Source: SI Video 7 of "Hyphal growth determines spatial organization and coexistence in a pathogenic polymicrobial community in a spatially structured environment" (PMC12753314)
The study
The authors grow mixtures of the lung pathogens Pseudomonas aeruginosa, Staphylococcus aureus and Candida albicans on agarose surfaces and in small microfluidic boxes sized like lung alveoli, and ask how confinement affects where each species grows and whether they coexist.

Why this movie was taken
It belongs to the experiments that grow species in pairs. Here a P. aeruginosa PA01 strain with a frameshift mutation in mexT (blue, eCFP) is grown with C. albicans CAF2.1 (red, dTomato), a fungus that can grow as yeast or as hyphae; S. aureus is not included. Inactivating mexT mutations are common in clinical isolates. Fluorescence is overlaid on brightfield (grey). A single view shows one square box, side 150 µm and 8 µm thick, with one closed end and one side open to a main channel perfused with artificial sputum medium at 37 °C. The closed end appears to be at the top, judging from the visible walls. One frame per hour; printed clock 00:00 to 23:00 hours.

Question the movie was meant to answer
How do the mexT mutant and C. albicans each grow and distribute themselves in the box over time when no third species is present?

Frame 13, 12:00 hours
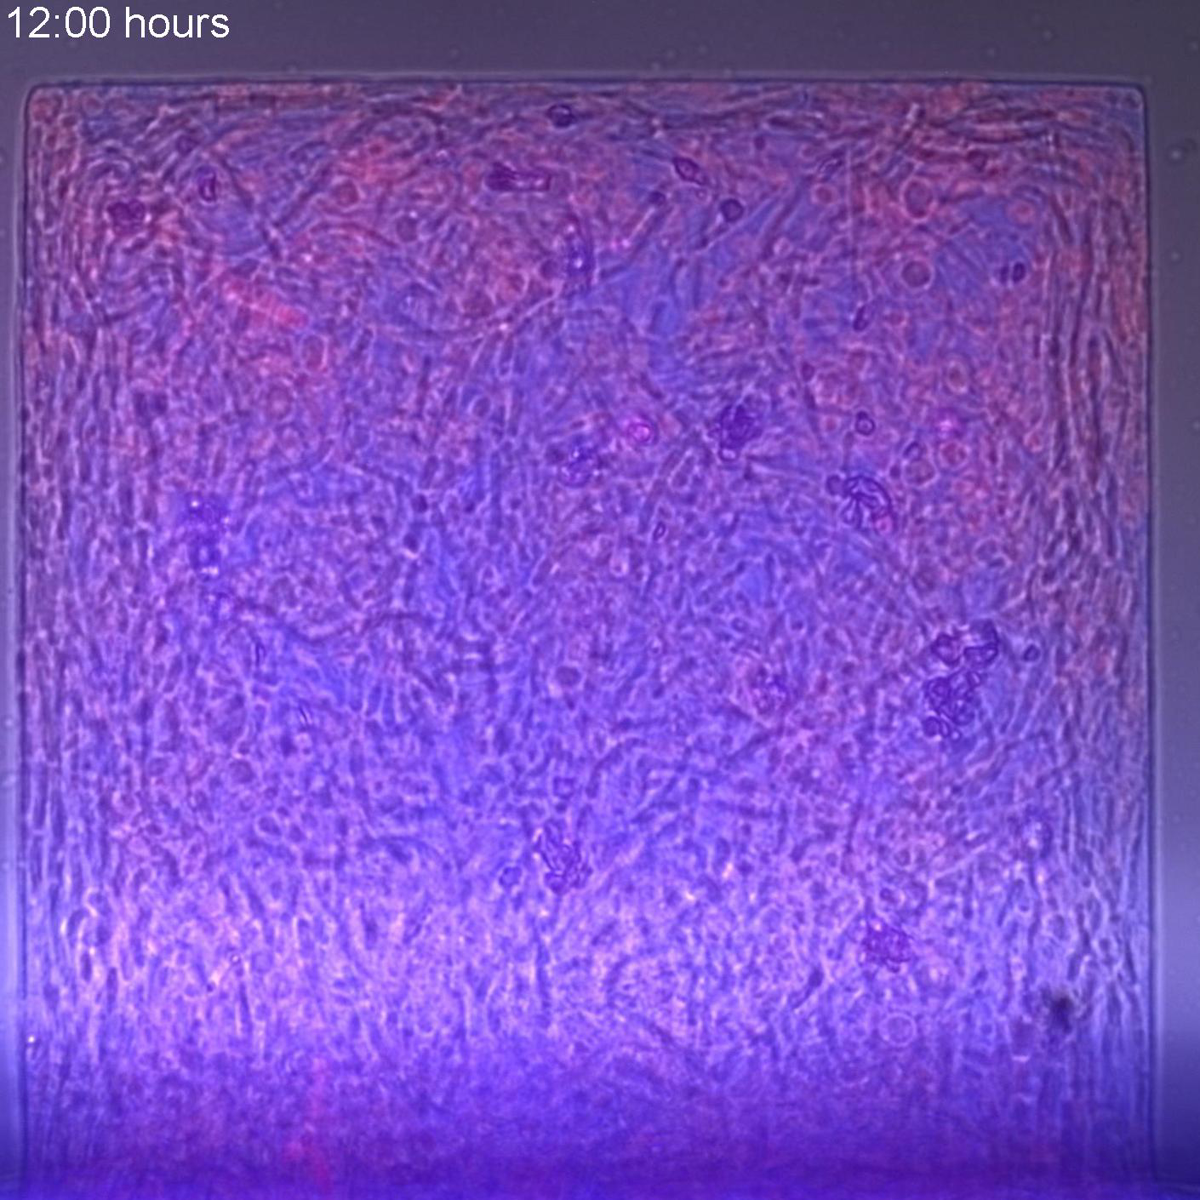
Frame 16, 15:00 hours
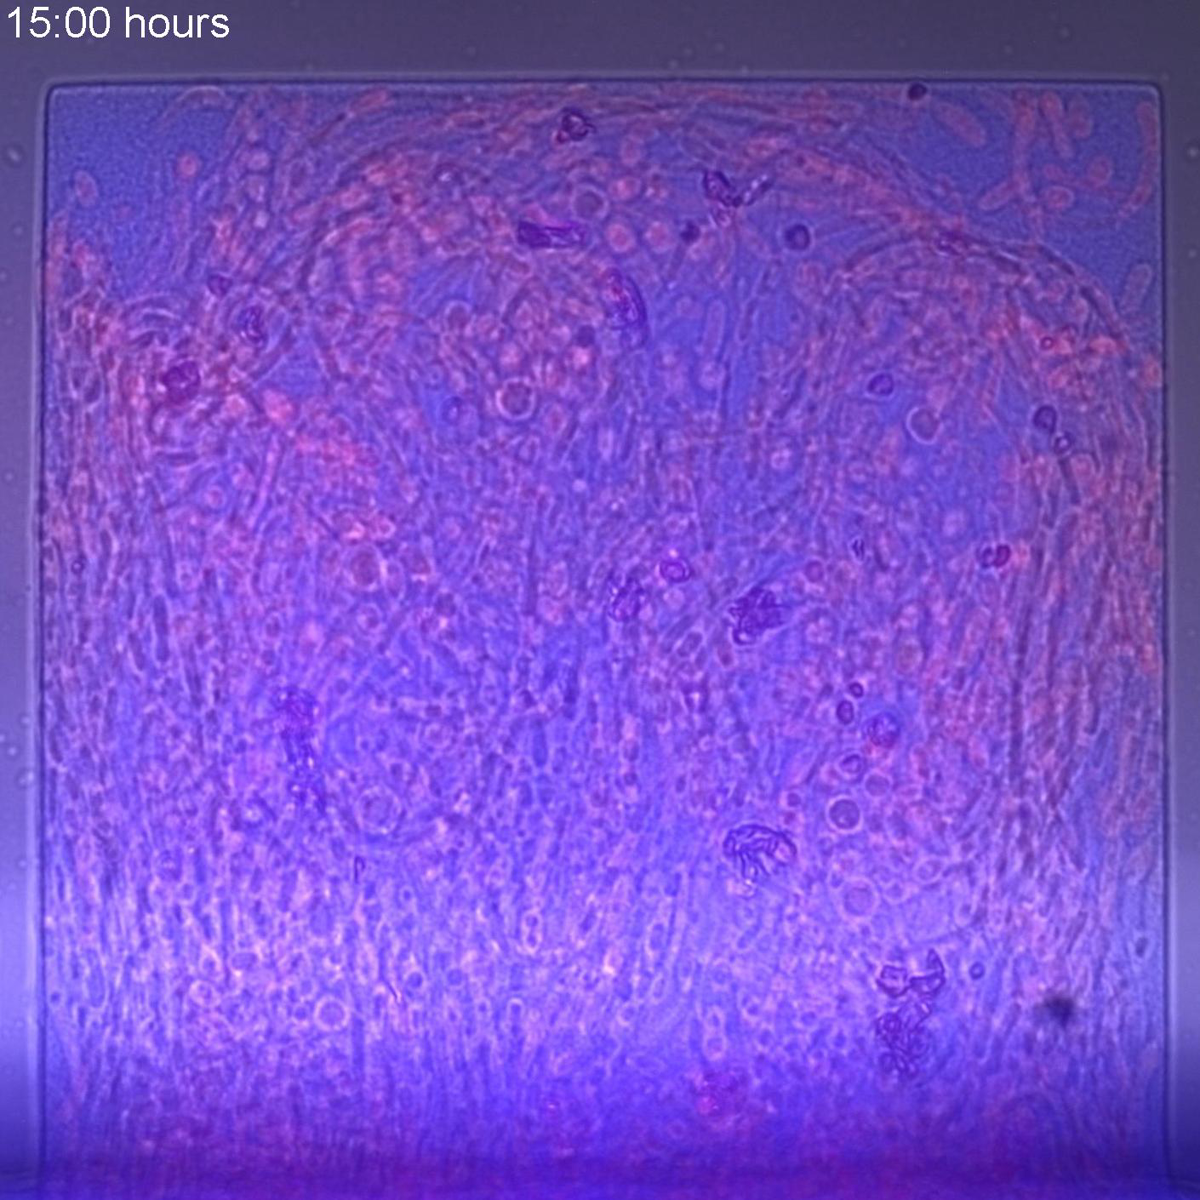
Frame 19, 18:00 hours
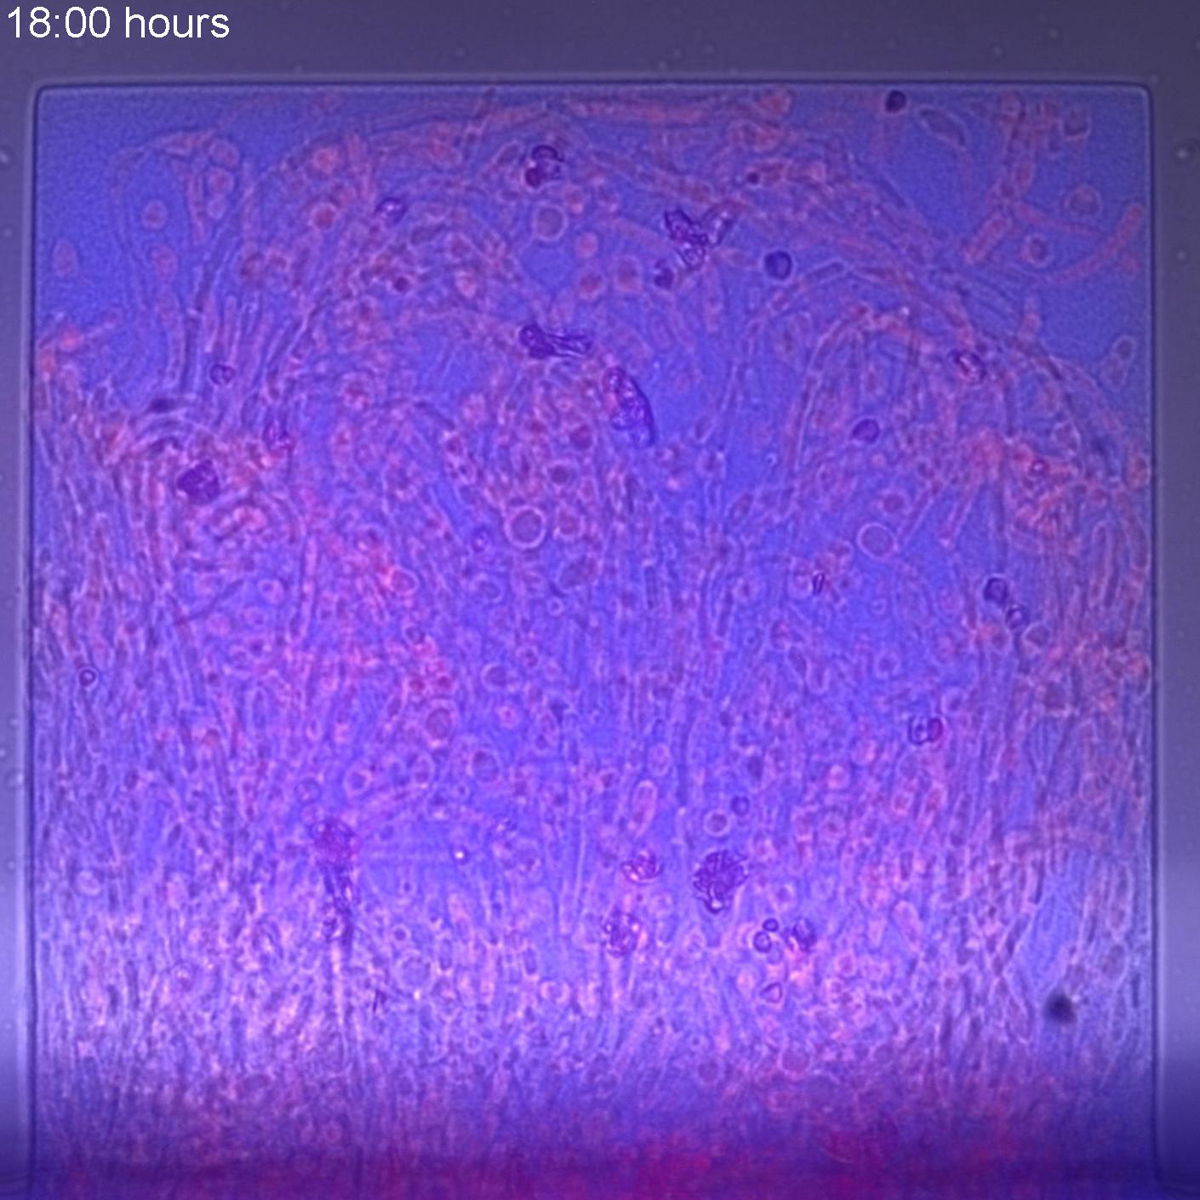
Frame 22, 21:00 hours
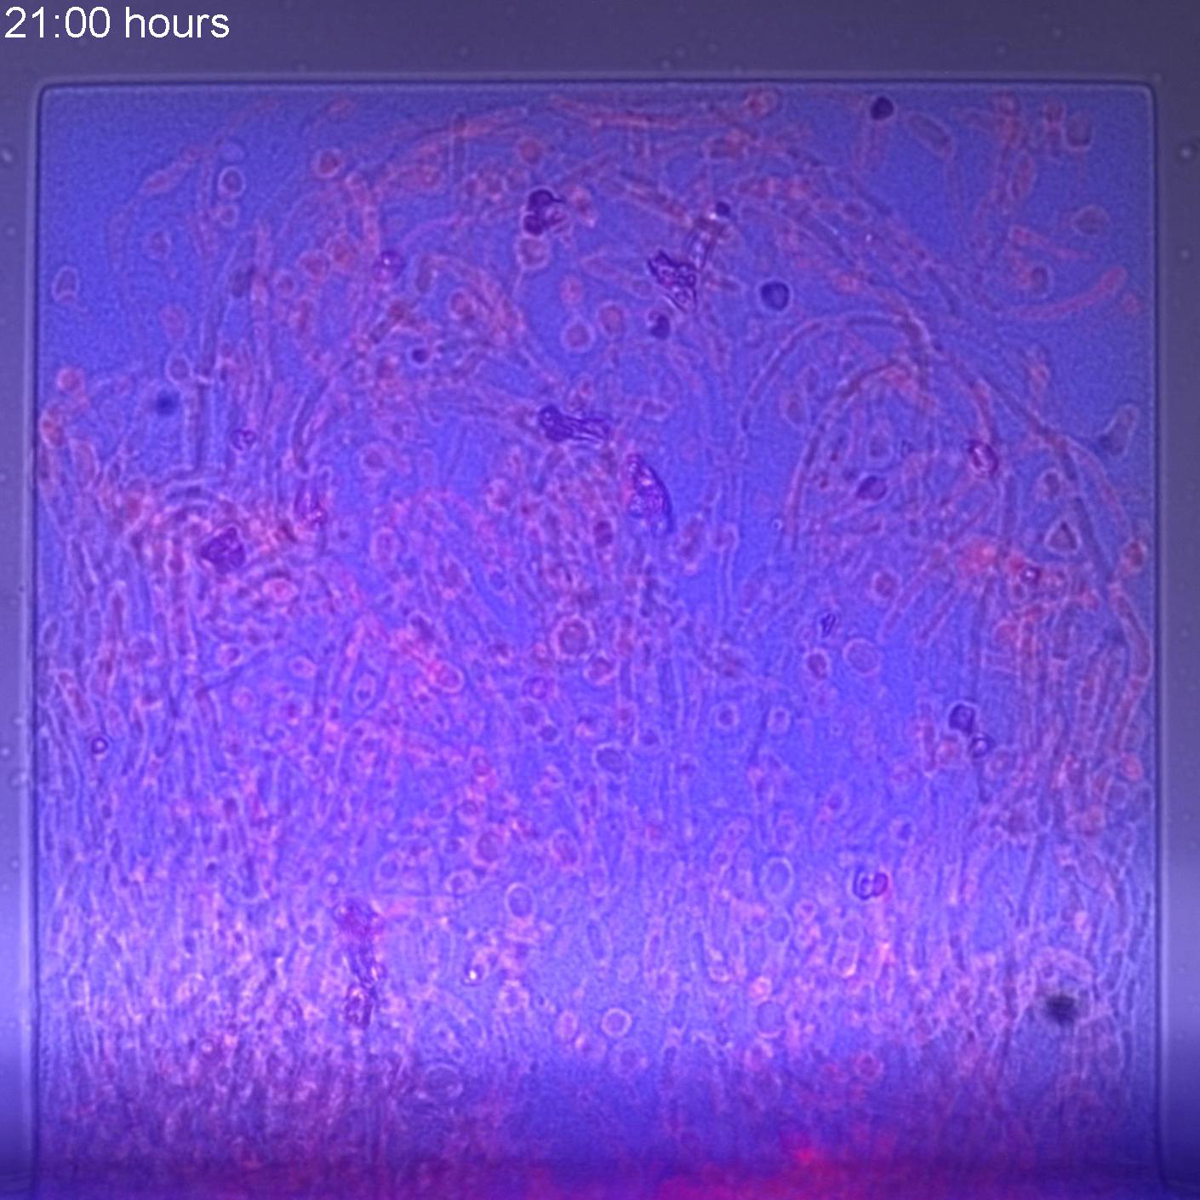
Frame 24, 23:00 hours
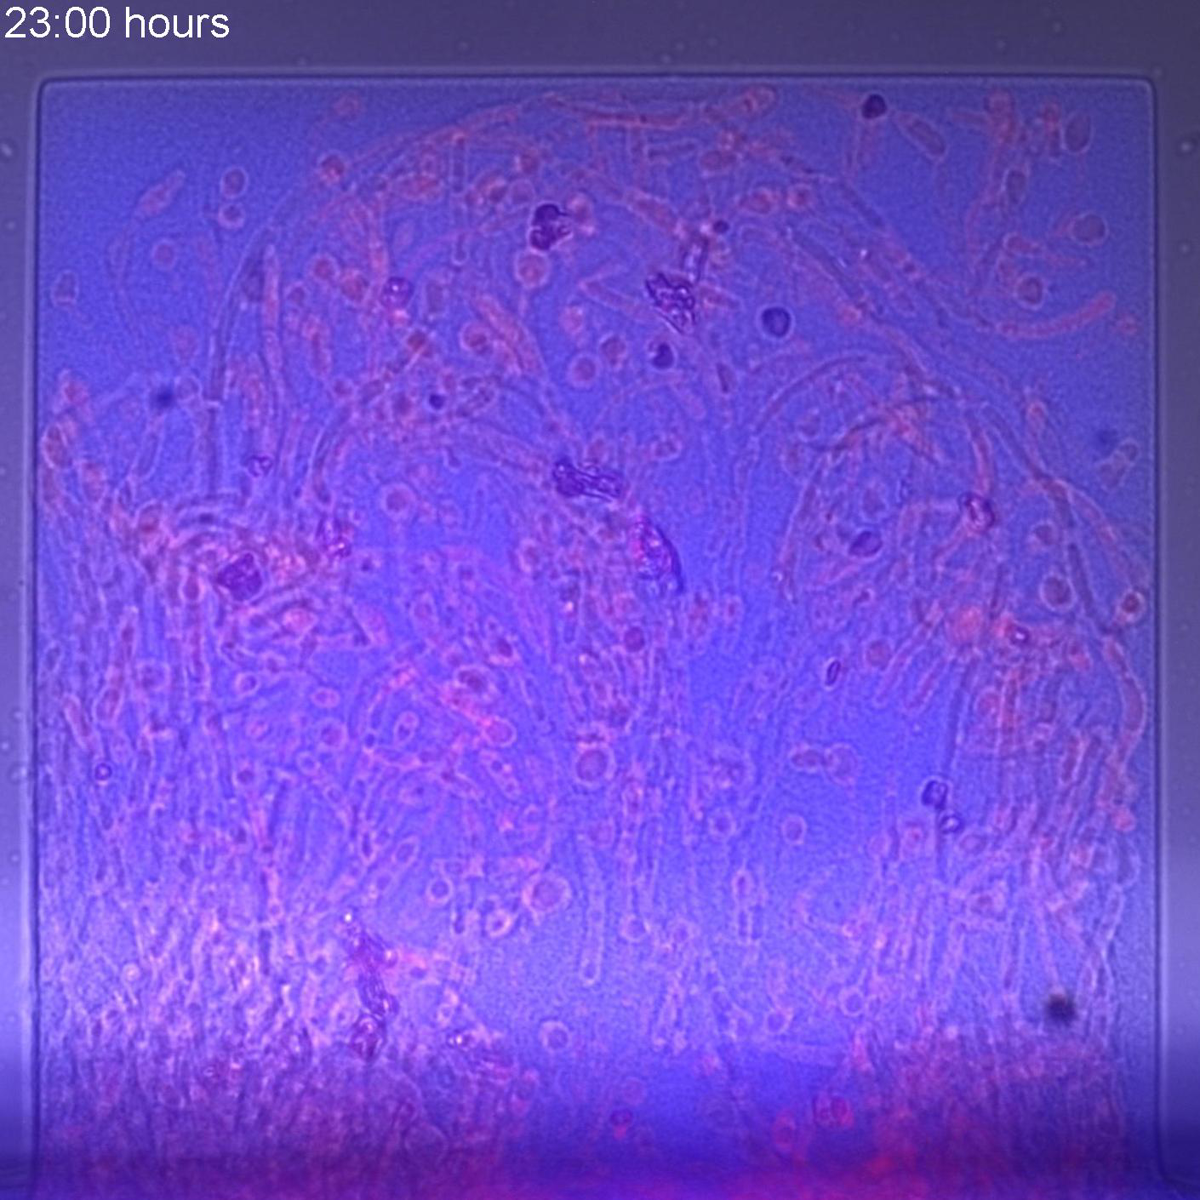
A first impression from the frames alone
Closed corners nucleate bacterial pockets that wedge the fungal mat off the walls. Seen: packed eCFP-positive regions open in one corner at 13 h and the other by 14 h, while hyphae at the middle of the end wall stay nearly in place and become an arch. The bundle beyond each pocket slides with little internal stretch. Inference: stiff hyphae cannot follow a sharp corner, so a small space remains where rods divide and are protected from washout. Pressure there would push bundles along the walls. This would make corner geometry, rather than distance from the mouth alone, decide where bacteria displace the fungus. Flow pulling the bundles out while rods fill the space remains possible.

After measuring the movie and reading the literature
Bacteria fill corners as fungal mat slides away
In the one chamber filmed of mutant Pseudomonas with Candida, both closed corners (2 of 2) turned from packed fungus to packed bacteria while the fungus in the middle of the end wall stayed longer; the fungal bundles along the side walls were already sliding out hours earlier, and whether bacteria push them or only fill the space behind is untested.

What cannot be settled comes first. There is one mexT + C. albicans box, filmed hourly; no movie blocks division, changes flow or rounds the corner. The cause is therefore inferred.

What is seen: by 12 h the box is packed with hyphae and bacteria. From 13 h the right closed corner, and by 14 h the left, clear of dense hyphae and hold rod-textured blue pockets, 2 of 2 corners. Corner-connected smooth area rises from zero at frame 13 to 1104 (left) and 1410 um2 (right) at frame 24; the end-wall middle clears later, reaching half. Drift was measured and removed.

The left wall bundle slides at 9-10 px/h by frames 10-11, before a resolved pocket, while the end-wall middle moves 0-5 px/h. It stretches about 0.02/h, the centre 0.06/h, so 'little internal stretch' holds. The corner was not bluer than the end-wall middle before opening, the left corner held hyphae, and bacteria-rich lenses are seen earlier inside the mat.

Near-uniform wall sliding without corner pockets occurs in 2 of 3 other hyphal movies: the wild-type pair (65-68 px/h) and the mexT three-species box (79-90 px/h). The third, wild-type three-species, does not slide uniformly. None of the three shows corner pockets, but the mexT three-species movie ends at 19 h with right-corner texture falling. Corner bacteria thus seem unnecessary for sliding; this does not show that they do not push here.

Two measurements favour a push. Motion of 10-25 px/h only 60 px from the end wall means the corner region was expanding before it opened, with little sideways feed. Later, motion is graded inside the pockets, as growth there would give. Opening coincides with a burst to about 85 and 145 px/h, then slowing, which would fit slip, pull or release.

I favour slab export with bacterial replacement at about 45%, with a corner push at 30%.

The paper reports mexT dominance with C. albicans and edge skew. Fig. 4A appears to show this box; the mean image looks bluer at corners and side walls alike, with shading a caveat. mexT gains edges from S. aureus without hyphae. Corner-first order and sliding were not in the passages read. Nearest other work covers corners in fungal-bacterial channels and growth-driven expulsion.

Round-ended boxes and minute-scale tracking through 12-15 h would decide.

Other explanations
(a) First reader's model: bacteria dividing at the corner wedge the bundles off, about 30%. For: local corner expansion before opening, graded motion inside pockets, thin blue gap at the right corner in frame 13. Against: left corner held hyphae at frames 12-13; bacteria-rich lenses appear earlier inside the mat; sliding occurs without corner pockets in 2 movies; bundles decelerate as pockets grow, though slowing growth could do that. Stiffness as the reason for the gap is untested.
(b) mexT advantage at walls whatever the fungus does, about 12%. For: Fig. 4A mexT + S. aureus shows edge gain without hyphae (text). Against: fungal bundles keep the side walls for hours.
(c) Channel flow or biofilm drag pulls the mat, about 10%. For: burst at opening. Against: burst differs left and right. Not excluded.
(d) Artefact, about 3%: drift removed; texture, red and blue change together. Blue is from the glass surface and red from mid-depth, so packing through all 8 um is not shown.

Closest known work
PMC12753314 (opened, passages and Fig. 4), nearest: same box; reports mexT dominance and edge skew. Left as new: corner-first order, slow end-wall middle, early low-strain sliding.
PMC8548513 (opened, passages): corner angle alters fungal and bacterial biomass in microchannels; hyphae get trapped between corners and block bacteria. Differs: other species, winding channels, fungus not replaced by bacteria.
PMC10718426 (opened, passages): one-dimensional model of growth-driven expulsion from open microchannels, mentions closed-end founders. Differs: no hyphae, no corners.
PMC6613077, PMC8265656: search results only, not opened.

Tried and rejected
Stage drift as the motion (removed). Bacterial corner pockets as necessary for wall sliding (absent in 2 movies that slide). First bacteria-rich patch lying in a corner (interior lenses earlier). Sliding as universal (fails in SI Video 1). A growth-budget test of whether corner division alone fills the pocket at 13-14 h was not completed: threshold areas undercount pockets crossed by hyphae. PIV in SI Videos 6 and 2 has weak drift matches (r 0.24-0.54), so absolute speeds are uncertain by a few px; many central windows failed to correlate.

